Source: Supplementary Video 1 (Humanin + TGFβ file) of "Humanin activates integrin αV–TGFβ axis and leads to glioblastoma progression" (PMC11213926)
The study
The authors treat cultured human glioblastoma stem cells with humanin, a small peptide encoded in mitochondrial DNA, and test its effects on cell behaviour, and whether integrins and TGFβ signalling play a part.

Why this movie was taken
It belongs to a live-imaging set of X02 cells given 20 µM scrambled humanin, 20 µM humanin, or treatments with TGFβ (0.5 ng/mL), GLPG0187 (integrin inhibitor, 10 µM) or anti-TGFβ antibody (1 µg/mL). Two files carry this same caption, one probably meant as anti-TGFβ; by file order this one is probably TGFβ, but that is not certain. Cells were fixed to the dish with Cell-Tak the day before treatment. Single greyscale panel from a Nanolive 3D Cell Explorer-fluo, which maps refractive index; no fluorescent marker is described. Recorded for 24 h; about 500 distinct images repeated to 2,499 frames. No printed clock or scale bar.

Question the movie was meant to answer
How do individual cells behave over a day in this condition, and do they change position, how far and how fast?

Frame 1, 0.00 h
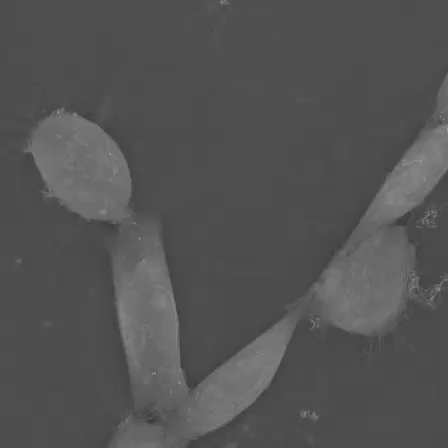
These are human glioblastoma stem cells, which in general crawl by coupling actin protrusion at one end to integrin grip on the substrate and myosin-driven retraction at the other. From other work, αv integrins can release TGFβ from its latent complex, and TGFβ signalling can in turn raise integrin and matrix expression, a loop that favours invasion. Humanin, known as a secreted, cytoprotective mitochondrial peptide, is being tested as an input to that behaviour, here probably with added TGFβ, though the captions leave open the anti-TGFβ antibody. Cell-Tak complicates the readout, because this mussel-protein glue holds cells without needing integrins.

At the start, the cells are attached and mostly joined end to end in a sparse chain, with open substrate around them. Several are strap- or spindle-shaped with tapered ends, suggesting tension along their long axis, while two are broader and more compact. Fine fibres fringe these two, either filopodia or retraction fibres; a still cannot say which. Refractive index reports local dry mass, so the dense round body inside the strap-shaped cell is probably a nucleolus, and the small bright puncta are probably lipid droplets or other dense vesicles. The cells look intact, without obvious blebbing; movement cannot yet be judged.

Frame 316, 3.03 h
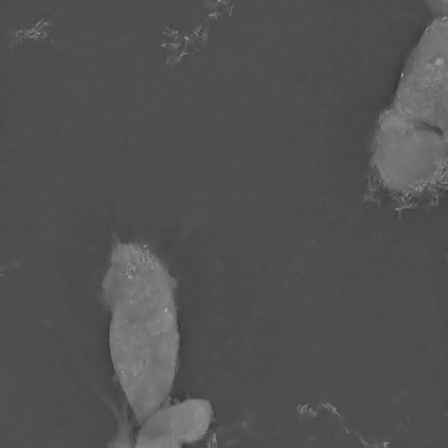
The chain behaves as a contractile, mechanically linked group whose weakest connection gives way. For about 2.7 h the broad cell beside the spindle cell pulls away toward its other neighbours, drawing the link between them into a thin tether. The tether then fails within about six minutes, between 2.79 and 2.89 h. The broad cell jumps away by roughly half its width and the spindle cell recoils into a compact oval at the other end, with only a faint strand left along the old path. Slow loading followed by quick release from both ends supports the tension inferred earlier, probably from actomyosin, with failure of the tether, a cell-cell contact or substrate grip.

On the other arm, the oval cell closes onto the strap-shaped cell until their outlines overlap; fusion is not shown. Its outer end withdraws leaving long fibres, so these are mostly retraction fibres, and from about 2.6 h its flank bulges with a ragged margin. The strap-shaped cell shortens, and its nucleus, now with a visible envelope and nucleolus, shifts toward the base. Cell-Tak has not immobilised them, but this field alone cannot credit humanin or TGFβ.

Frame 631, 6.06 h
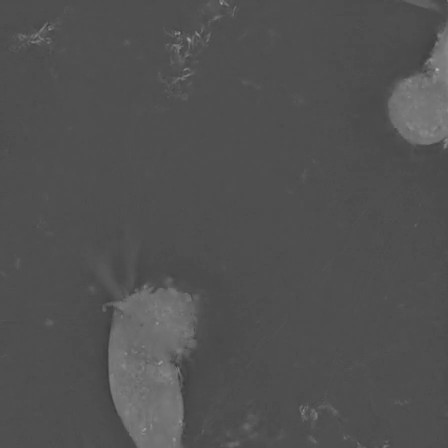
The elongated body at the free end of the lower group tests directions but commits to none. By 3.9 h it extends several tapered processes, and by 4.5 h one thick arm dominates and reaches sideways. The arm collapses to a stub within about ten minutes, between 5.15 and 5.29 h, probably because it lost grip and contraction reeled it in; its soft focus suggests it was partly off the substrate. Short side processes re-form afterwards. The recoiled spindle cell, meanwhile, has drawn back out of view by 3.2 h.

A soft lobe swells on the opposite flank from about 3.3 h and carries round blebs from about 3.7 h, so the early absence of blebbing no longer holds. By 5.2 h a broad lobe with a bleb-covered margin occupies that side. High cortical tension or weak membrane-cortex attachment could produce these blebs. The body persists, so this is not evidence of death. The lobe could belong to the overlapping partner cell.

The separated group keeps retracting toward its neighbours, and by 6.06 h its outer cell is smooth and rounded, through lost adhesion or perhaps mitotic entry; no chromosomes are visible. Shape changes greatly, but the lower body shows little net travel.

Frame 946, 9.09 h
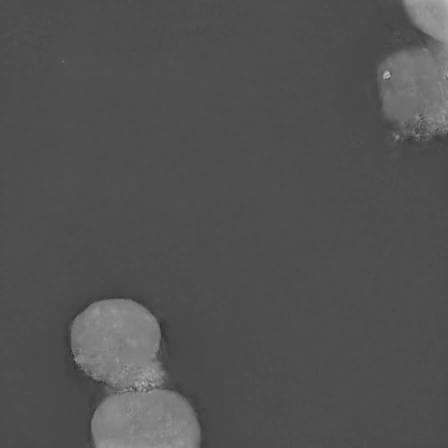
The lower cells lose their elongated shape and become a compact, contact-held pair. By 6.54 h the blebbing lobe resolves into a rounded body with its own outline against the strap-shaped cell, favouring a partner cell. It alternates between smoother outlines (near 6.5 and 7.7 h) and bouts of blebbing (near 6.9, 7.5 and 7.9 to 8.4 h). This reversibility fits cycles of cortical pressure and actin-myosin repair in a living cell. Single blebs can retract within 1 to 2 min (PMC4632591), so images three minutes apart follow bouts, not individual blebs.

From about 8.4 to 8.85 h the rounded partner dwindles in the optical section to a hazy, frayed footprint, while the strap-shaped cell broadens and the deposits on the dish stay equally sharp. It has therefore probably lifted off the dish onto its neighbour, which focus drift would not explain. In other interphase cells, partial loss of adhesion triggers actomyosin-dependent rounding (PMC10165398). Between 8.90 and 8.95 h the deposits vanish and both groups change at once, so the section has probably jumped upward. The smooth dumbbell with its rough, vesicle-rich or folded neck is the pair seen at a higher level, not a sudden rounding or a division; no mitotic figure appears.

In the separated group, the rounded cell shows a nucleus and nucleolus through 8.90 h, arguing against the mitotic entry suggested earlier. It too blebs and then smooths. Both groups reshape with little net migration.

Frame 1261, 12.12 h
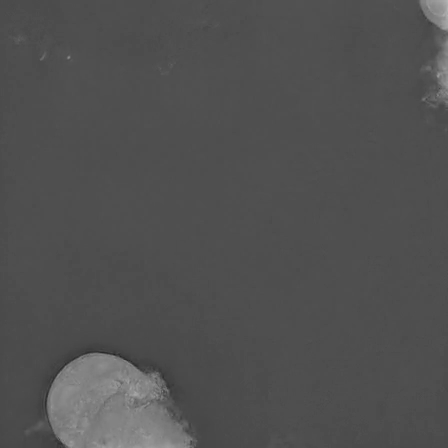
The cells are compacting against their neighbours rather than dispersing. After 9.60 h the upper cell of the lower pair moves toward and over its partner, covering most of a cell diameter by 12.12 h. It seems to pull back slightly near 11.1 h, but the substrate deposits shift the same way, so about half of that reversal is drift. The neck shortens and disappears, leaving a curved boundary inside the joined mass, so they overlap or wrap without evidence of fusion. The advancing side is the contact and the free edge stays smooth with no lamellipodium, favouring cell-cell adhesion and cortical contraction over ordinary crawling. Neighbours outside the field could also be pulling. The rough patch stays at the junction, probably folded membrane or small protrusions.

The separated group likewise withdraws: its outer cell stays rounded until about 11.1 h, then retreats beyond view, leaving a frayed margin. Only parts of the substrate deposits return, so the section probably still lies above the dish. They move by about a tenth of a cell diameter at most, so neither group's travel is stage drift. Glioblastoma stem cells often form spheres in culture, but treatment dependence remains untested here.

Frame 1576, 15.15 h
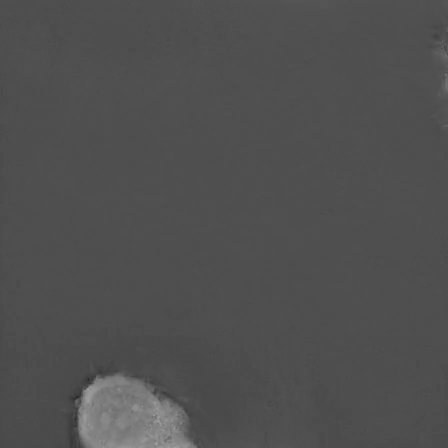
The lower pair is still compacting, but its free surface switches from smooth to actively protrusive. Near 13.13 h the cleft between the partners deepens again, which argues against fusion and suggests their contact is still being remodelled. Between about 13.3 and 13.6 h the pair shifts sideways toward the separated group by roughly a third of a cell diameter, while a substrate deposit hardly moves in that direction, so this is real motion. A thin, pointed flap briefly stands out from the flank left behind, probably membrane still held by the dish. Between 13.85 and 14.14 h the exposed cap withdraws sharply toward its neighbours, and its margin breaks into small bumps and short spikes. These could be blebs, folded membrane left by lost surface area, or actin-based microvilli and filopodia; they are too fine to separate here. The cap partly re-emerges by 15.15 h, so the withdrawal is not simply one-way.

An oval compartment with several denser bodies now lies inside, probably a nucleus with nucleoli, though a tightly wrapped cell is possible. The intact outline and continued reshaping do not suggest lysis.

The separated group also recedes, leaving only a frayed margin. The substrate deposits leave view after about 13.9 h, so later small displacements are not reliable measures of migration.

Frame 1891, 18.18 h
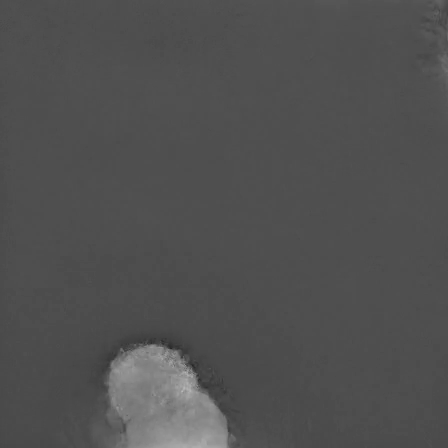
The lower pair stops compacting and re-extends into open space, with its protrusive surface now reaching the free edge. Until about 17.5 h the capping cell shows little net movement, while the rough patch beside its partner grows into a tuft of short spikes. From about 17.5 to 18.2 h the cap pushes outward by roughly two-fifths of its diameter and sideways by about a quarter. A cleft marks it off from its broader partner, the roughness spreads along the shared flank, and the rough fringe then covers the cap's top.

The tuft's persistence favours actin-rich microvilli, filopodia or ruffles over brief blebs, though folded membrane remains possible. The patch earlier described as staying at the junction has therefore spread, or the cell has rolled and carried it round. The partner may be pushing the cap outward. A soft, faint body also appears beside the pair on the side away from the separated group by 18.0 to 18.2 h, perhaps an out-of-focus neighbour shifted with it. Without visible substrate deposits, a stage shift could inflate the displacement, but not explain the changed contour.

The separated group's edge briefly re-emerges, then recedes behind a longer fringe, probably retraction fibres.

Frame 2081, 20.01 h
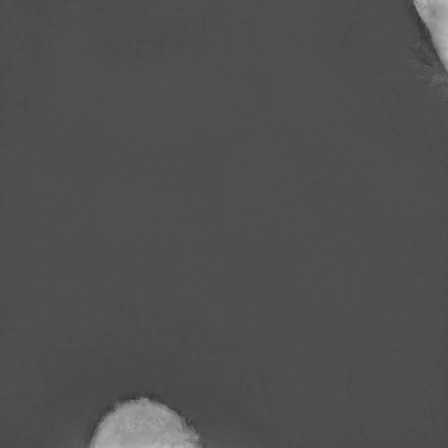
The lower pair's outward extension proves short-lived, and its capping cell pulls back toward its neighbours by roughly half a cell diameter. The withdrawal is fastest until about 19.09 h, nearly pauses, then continues slowly. The broader partner passes out of view, so whether the cap is drawn by contraction, rolls around it or moves with the whole cluster cannot be decided.

Meanwhile the separated group returns, its dense, smooth-edged cell body advancing past its fibre fringe by 18.79 h and then roughly holding position. Because the fringe also shifts the way the cap moves, part of the early motion could be shared stage drift. The cap's later withdrawal is harder to explain that way, since the other group stays put.

By 19.40 h the cap's outer flank has smoothed while spikes persist on the opposite flank, before the top turns bumpy again. This probably reflects locally sustained actin protrusions beside a remodelling cortex. The cells still oscillate more than they disperse.

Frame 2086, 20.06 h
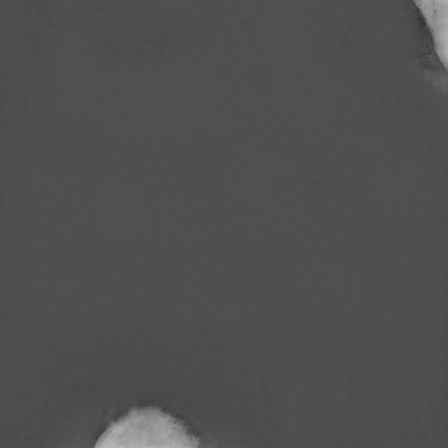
The cells change little over these three minutes, about one acquisition interval. The capping cell settles toward its neighbours by less than a tenth of its visible width. That continues its slow withdrawal, but one image-to-image step this small cannot separate contraction or rolling from a slight focus or position change.

The separated group's dense cell body stays in place, while its fringe looks shorter and more clumped, either because the fibres are bending or retracting or because they have slipped partly out of focus. Fine spikes persist on one flank of the cap, with a smoother opposite side, so its surface asymmetry outlasts this small displacement. This fits a locally maintained actin-rich or folded cortex, though the images cannot tell which. Neither group is dispersing, and no treatment effect can be inferred.

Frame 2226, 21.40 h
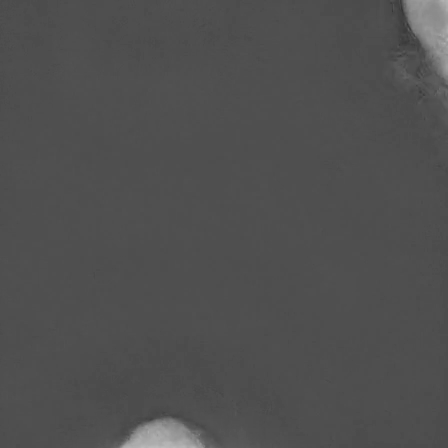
Both groups keep oscillating at their edges without dispersing, and the lower one shows the quicker reorganisation. The capping cell withdraws further until about 20.5 h, then by 20.73 h re-emerges slightly and shifts sideways, toward the separated group's side, by nearly half its visible width. It eases partly back by 21.0 h and then roughly holds. Its bumpy, spiky top becomes a smooth dome while the flanks stay frayed, so the cell or cluster has probably rolled and brought smoother cortex into view. Local loss of protrusions, or a different cell surface entering the optical section, could look the same.

The separated group's cell body bulges outward over its fringe until 20.73 h, pulls back until about 21.2 h to expose splayed fibres, then advances again by 21.40 h. Fibres left exposed as the body withdraws fit retraction fibres. The two groups move in opposite lateral directions during the fast step, so stage drift alone cannot explain it. This looks like cycles of contraction and relaxation, with little net travel visible.

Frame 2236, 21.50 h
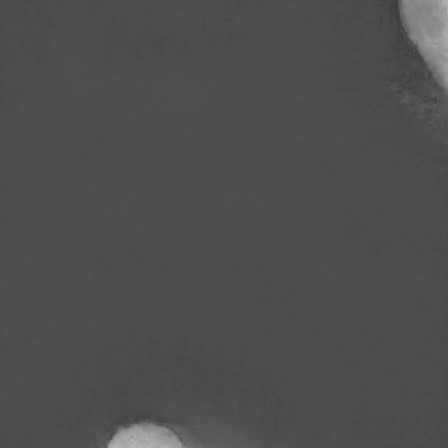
The lower group swings back while the separated group pushes out slightly, so the cycle of small, reversible movements continues. Within about five minutes the capping cell shifts sideways, away from the separated group, by about a sixth of its visible width and settles slightly toward its neighbours. This partly undoes the fast sideways step before 20.73 h, favouring rolling or tugging within a cohesive cluster over directed crawling. Its dome flattens and fine bumps return along the top, so the smooth surface was temporary or has rotated out of view.

The separated group's cell body bulges outward early and then holds, while its clumped fringe slides along the margin and splays into separate fibres. Flexible retraction fibres dragged or released by the moving body would do this, although filopodial growth is possible. Both groups share a component of motion in the same direction, so some drift may contribute, but the cap moves about three times farther.

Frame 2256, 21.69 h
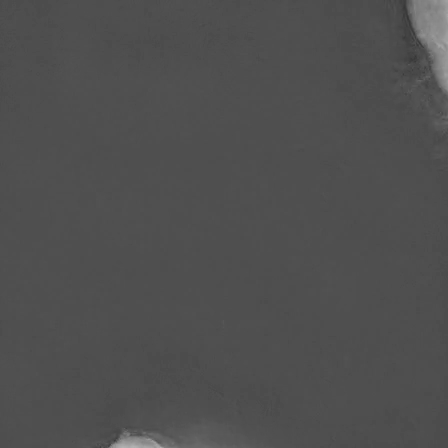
The capping cell keeps pulling back toward its neighbours as its exposed surface loses its rounded form. Over about 11 minutes its dome sinks by roughly a third of its visible height, mostly by 21.60 h, then narrows to a small, irregular peak slightly farther from the separated group. A soft, dense skirt becomes clearer on the flank facing that group. It could be a thin lamella, a partner cell rising beside the cap, or part of the cap outside the focal plane. Contraction or rolling within the cluster would fit; lysis is not indicated.

The separated group's cell body also withdraws slightly along part of its margin, and its edge turns from smooth to finely bumpy, perhaps because membrane folds as the surface slackens. Its fringe clumps and splays within minutes without net growth, favouring passively flexing retraction fibres over advancing filopodia, though interference texture limits fibre detail. Both groups therefore retreat a little, and neither disperses.

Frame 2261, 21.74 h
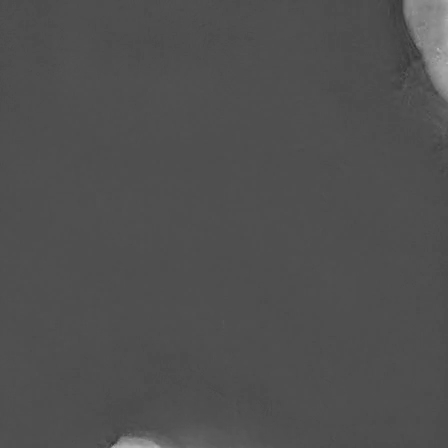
The separated group's cell body pushes back out, reversing its last small retreat, while the capping cell sinks a little further toward its neighbours. Both changes appear between one image and the next, about three minutes apart, so their speed within that interval is unresolved. The separated cell's finely bumpy edge becomes smooth as it advances, which fits slack membrane folds being taken up as the surface is stretched or pressurised. Dense granules near its margin, probably lipid droplets or other vesicles, shift with it. Its fringe fades and spreads along the margin rather than advancing as a front, again favouring flexing retraction fibres, though some may have left focus.

The cap loses about a third of its remaining visible height, and its irregular peak becomes a low, smooth dome. The soft skirt beside it persists but remains unidentified. A small shared drift or focus change could account for part of both movements. Neither group shows dispersal.

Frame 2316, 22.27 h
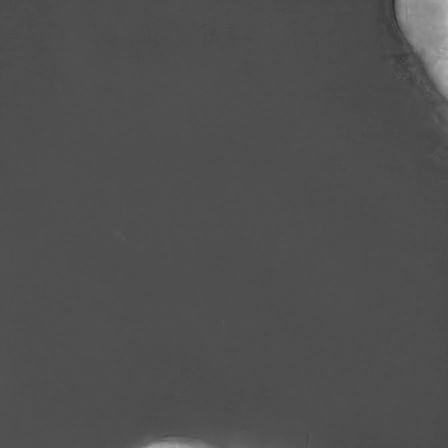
The capping cell, or the cluster beneath it, probably rolls while the separated group completes another retreat and return. The cap holds still until about 21.91 h, then shifts toward the separated group's side by well over half its visible width, sinking almost out of view by 22.10 h before re-emerging as a broader, smoother dome. That dome occupies the place of the soft skirt, which fades as it arrives. The skirt was therefore probably part of this cell or a partner rising into the optical section, rather than a thin lamella. A handover between two cells could look the same.

The separated cell body first advances a little, draws back most at 21.88 to 21.93 h, then pushes out farther than before by 22.10 to 22.18 h and eases slightly. Its fringe is exposed as the body retreats and again splays without steady growth, fitting flexible retraction fibres. The cap and this body move in opposite lateral directions after 21.91 h, so stage drift alone cannot explain both. Movement remains local, with no dispersal.

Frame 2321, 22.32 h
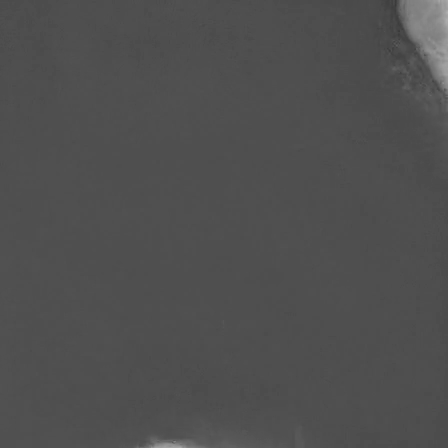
The capping cell's surface becomes irregular again while the separated group's cell body draws back slightly, another small reversal with no net travel. Both changes appear between one image and the next, about three minutes apart. The cap sinks only marginally, but its smooth dome flattens into a bumpy margin with a small peak on the flank away from the separated group. That fits slack cortex folding or short actin protrusions forming, or slight rolling that exposes rougher membrane.

On the other flank a soft, low skirt reappears, with a narrow upright projection farther out. With dome and skirt now present together, the earlier inference that the skirt was not a thin lamella looks less secure; a lamella with a protrusion or an out-of-focus partner cell are both possible.

As the separated cell body retreats, its fringe gathers into a denser, feathery clump near the margin and the lower strands fade. This fits flexing retraction fibres, though a small focus change could contribute to both groups.

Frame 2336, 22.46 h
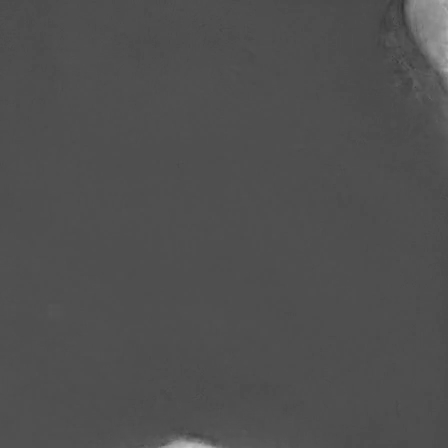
The capping cell rounds up again and shifts toward the separated group's side, probably another roll or tug within the cohesive cluster. By 22.36 h its bumpy margin has become a dome, and by 22.39 h it has moved by roughly a quarter to a third of its visible width and risen slightly. It then stops moving sideways and settles a little. Fine projections persist on its top and flanks, so actin-based spikes or membrane folds outlast the rounding. The skirt fades as the dome moves toward it, again fitting a rolling cap or partner cell better than a stable lamella. The narrow projection is gone by 22.36 h, too brief to identify.

The separated cell body withdraws slightly and its margin smooths. Its fringe briefly spreads into a lacy veil, clumps, then thins into short splayed fibres, fitting flexing retraction fibres, though a transient membrane ruffle is possible. Both groups shift in the same lateral direction, so drift may contribute, but the cap moves farther. Neither disperses.

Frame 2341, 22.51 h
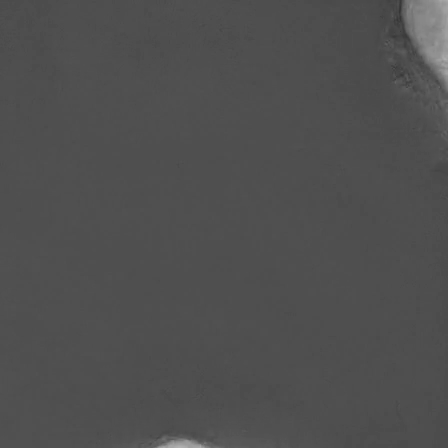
The separated group's cell body pushes back out after its last slight withdrawal, again without net travel. Within one acquisition interval it advances mainly toward the lower group, by a small fraction of its visible width, with a crisper, smooth margin. That fits cortex being re-stretched as the body shifts or relaxes, though a focus change could also sharpen the edge. Its short, splayed fibres gather into a dense, tangled clump that moves in the same direction as the body, with a thinner fringe extending farther along the margin. Fibres carried along this way fit flexible retraction fibres, although small ruffles remain possible.

The capping cell shifts slightly sideways, away from the separated group, partly reversing its last step, and keeps almost the same height and a fine fringe. Both groups move by a similar amount in the same lateral direction, so shared drift could account for the cap's step; it is not good evidence for another roll. Drift in the image plane explains less well the separated body's advance toward the lower group, because the cap barely sinks.

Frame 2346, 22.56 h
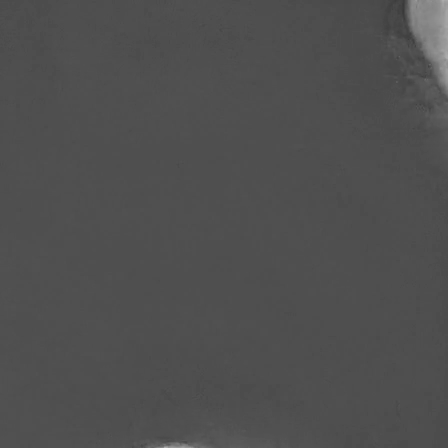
The separated group's cell body slackens back slightly along its fringed flank, partly undoing its last outward push within one acquisition interval. Its margin straightens rather than retreating evenly: the upper part draws away from open space while the lower part stays nearly in place, which suggests a local shape change or slight turn, not whole-cell travel. The dense fibre tangle opens into sparse strands, including one thin fibre pointing away from the body with small dense puncta nearby, and a smaller clump remains farther along the margin. Such rapid rearrangement without an advancing front again favours flexing retraction fibres, though some may simply have changed focus.

The capping cell sinks marginally toward its neighbours, a step small enough to be drift or focus. A faint soft skirt returns on the flank facing the separated group, so this structure recurs, but whether it is a lamella or an out-of-focus partner stays unresolved. Neither group disperses.

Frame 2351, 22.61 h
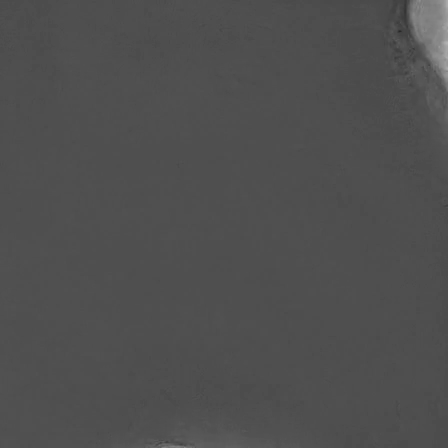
The separated group's cell body draws in slightly along most of its margin, by a few hundredths of a cell diameter within one acquisition interval, as its outline rounds. The retreat is small and touches the upper as well as the lower flank, so slight contraction, a small lateral shift or focus would all fit, with no sign of whole-cell travel. Beyond the withdrawing lower end lies a mottled, less dense flap, probably thin cytoplasm or folded membrane left as the dense body retreats, although a neighbouring cell's edge is possible.

Fibres and puncta gather into a denser tangle beside the upper flank, yet one thin fibre pointing into open space stays almost in place. That suggests its tip may be anchored, as expected of a retraction fibre, whereas the surrounding strands flex more freely. A small dense structure also appears farther along the margin, too little of it visible to identify.

The capping cell sinks to about half its remaining visible height, its smooth top becoming narrower and creased, while the soft skirt facing the separated group becomes clearer. Slackened cortex or slight rolling fits, but focus could contribute. Neither group disperses.

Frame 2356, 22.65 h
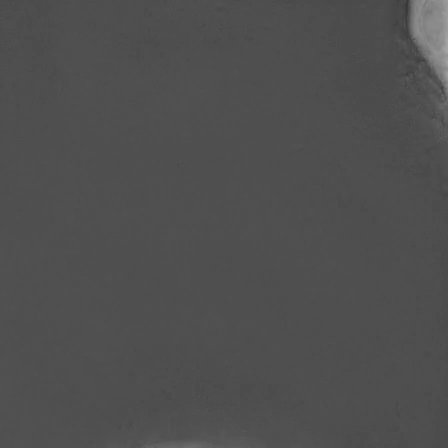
The separated group's cell body bulges back out at its lower flank, undoing much of its last withdrawal within one acquisition interval. Its margin becomes smooth and evenly tapered, fitting slack cortex being re-stretched as the body changes shape or redistributes its contents. An oval compartment with a faint outline now shows clearly inside, probably the nucleus, though a vacuole or overlapping cell is possible. If it is the nucleus, an intact outline argues against mitosis.

The mottled flap largely disappears, replaced by short strands close to the body. Its brief appearance fits folded membrane or thin cytoplasm better than a stable neighbouring edge, though a focus change could also hide it. The fibre tangle slides along the margin toward the body's lower end, leaving the upper flank nearly bare; fibres relocating without an advancing front again favour flexing retraction fibres.

The capping cell loses its crease and its dense, sharply bounded top, leaving only a low, diffuse haze at its place. The dense body has probably drawn back out of view, with out-of-focus cytoplasm left behind; defocus alone could also do this. Neither group disperses.

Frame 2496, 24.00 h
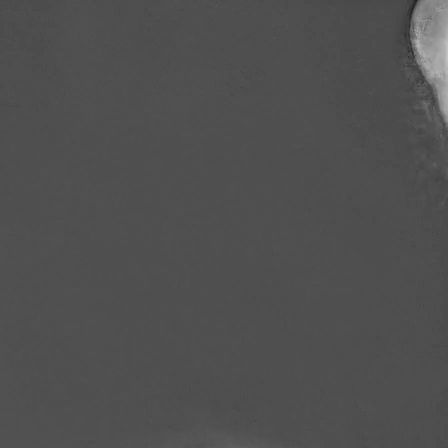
The separated group's cell body stays in place and lengthens along its margin toward the lower group, while the capping cell leaves view. The cap re-emerges from its haze by 22.80 h, shifts toward the separated group's side by roughly a quarter of a cell diameter by 22.89 h, then drops away by 23.11 h, leaving only a soft haze. Withdrawal into the cluster, rolling or a focus change could each explain this.

The separated body first bulges outward, eases back, and from 23.55 h shows a rounded lobe with a tapered extension below a shallow waist. The extension may be the same cell drawn out or a neighbour emerging; the waist is not evidence of division. The body looks denser and more granular, and the oval outline has faded, probably through thickening or rotation. Fibres clump and spread along its lower flank without an advancing lamellipodium, again fitting flexing retraction fibres.

Over the day, these cells mainly contract, cluster and oscillate locally. With both groups cut off by the field edge, net distance and speed cannot be measured, nor treatment effects assigned.

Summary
These glioblastoma stem cells behave as a contractile, mechanically linked group in which cell-cell contact and cortical tension seem to outcompete substrate grip. Actomyosin probably drives this, but no marker shows it. At 0 h, spread cells form a chain. One link thins into a tether that snaps between 2.79 and 2.89 h, with both ends recoiling, leaving two groups. A transient arm extends from the lower group from about 3.9 h and collapses within ten minutes, by 5.29 h. Blebbing comes and goes, mainly from about 3.7 to 8.4 h, without lysis.

The lower group's outer cell rounds up and, from about 8.4 h, probably lifts off the dish onto its neighbour. Just before 8.95 h the optical section jumps upward, so the smooth pair seen afterwards is partly a new view. By 12.12 h one cell overlaps the other. A deepening cleft near 13.13 h argues against fusion. The cap re-extends by 18.18 h and then withdraws in reversible steps, leaving only haze at 24.00 h. The separated group recedes, returns by 18.79 h with its fibre fringe, and ends drawn out along its margin. No division is seen.

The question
The movie answers this partly. The cells do change position, mainly by withdrawing toward neighbours and oscillating rather than by sustained crawling. Between 0 and 15.15 h the lower group's free edge retreats by roughly two lengths of the original oval cell, mostly through shortening and overlap. While deposits are visible between about 10 and 13 h they shift by about a tenth of a cell diameter at most, so the larger moves then are real. Later, some drift or focus change is possible. Late steps (21.50 and 22.46 h) cover a fraction of a cell width within minutes and often reverse. Individual tracks, absolute distances and speeds cannot be obtained, because cells overlap, leave view and lack a scale bar.

In the scrambled-humanin movie, spread cells also draw together into a rounded cluster by about 13 h, so contraction and clustering are not specific to this treatment. The other movie with this caption ends similarly, with a rounded clump leaving view. With one field per condition, Cell-Tak and uncertain treatment identity, no treatment effect can be claimed.

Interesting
First, cell bodies look denser late than at the start (0, 15.15 and 24.00 h), while the background stays similar. About half of the lower group's rise by 15 h arrives in the single step when the optical section jumps (8.95 h), and the highest values come at the field edge. Cells given scrambled humanin also brighten. Rounding into a thicker body and optical effects are therefore likelier than a treatment-driven rise in dry-mass concentration. Confidence in true densification is low. Test with calibrated three-dimensional refractive index, cell volume and controls for light exposure.

Second, a rough patch at the cell-cell junction becomes a spiky tuft and spreads along the flank by 18.18 h. It could be a local actin-rich domain or folded membrane stored during rounding. Persistence is fairly clear, composition is not. Image F-actin and membrane labels together, and test Arp2/3 or formin inhibitors.

Third, the cap and the separated body sometimes step in opposite lateral directions (20.51 to 20.73 h and after 21.91 h). Across 87 intervals from 18.7 to 22.9 h their sideways steps are uncorrelated, so shared drift is not the main source, although drift of a few hundredths of a cell diameter would go unnoticed. Cohesive clusters may roll or tug under fluctuating contractility. Confidence is moderate for movement, low for mechanism. Use wider fields, nuclear tracking, traction microscopy, myosin inhibition and cadherin blockade.

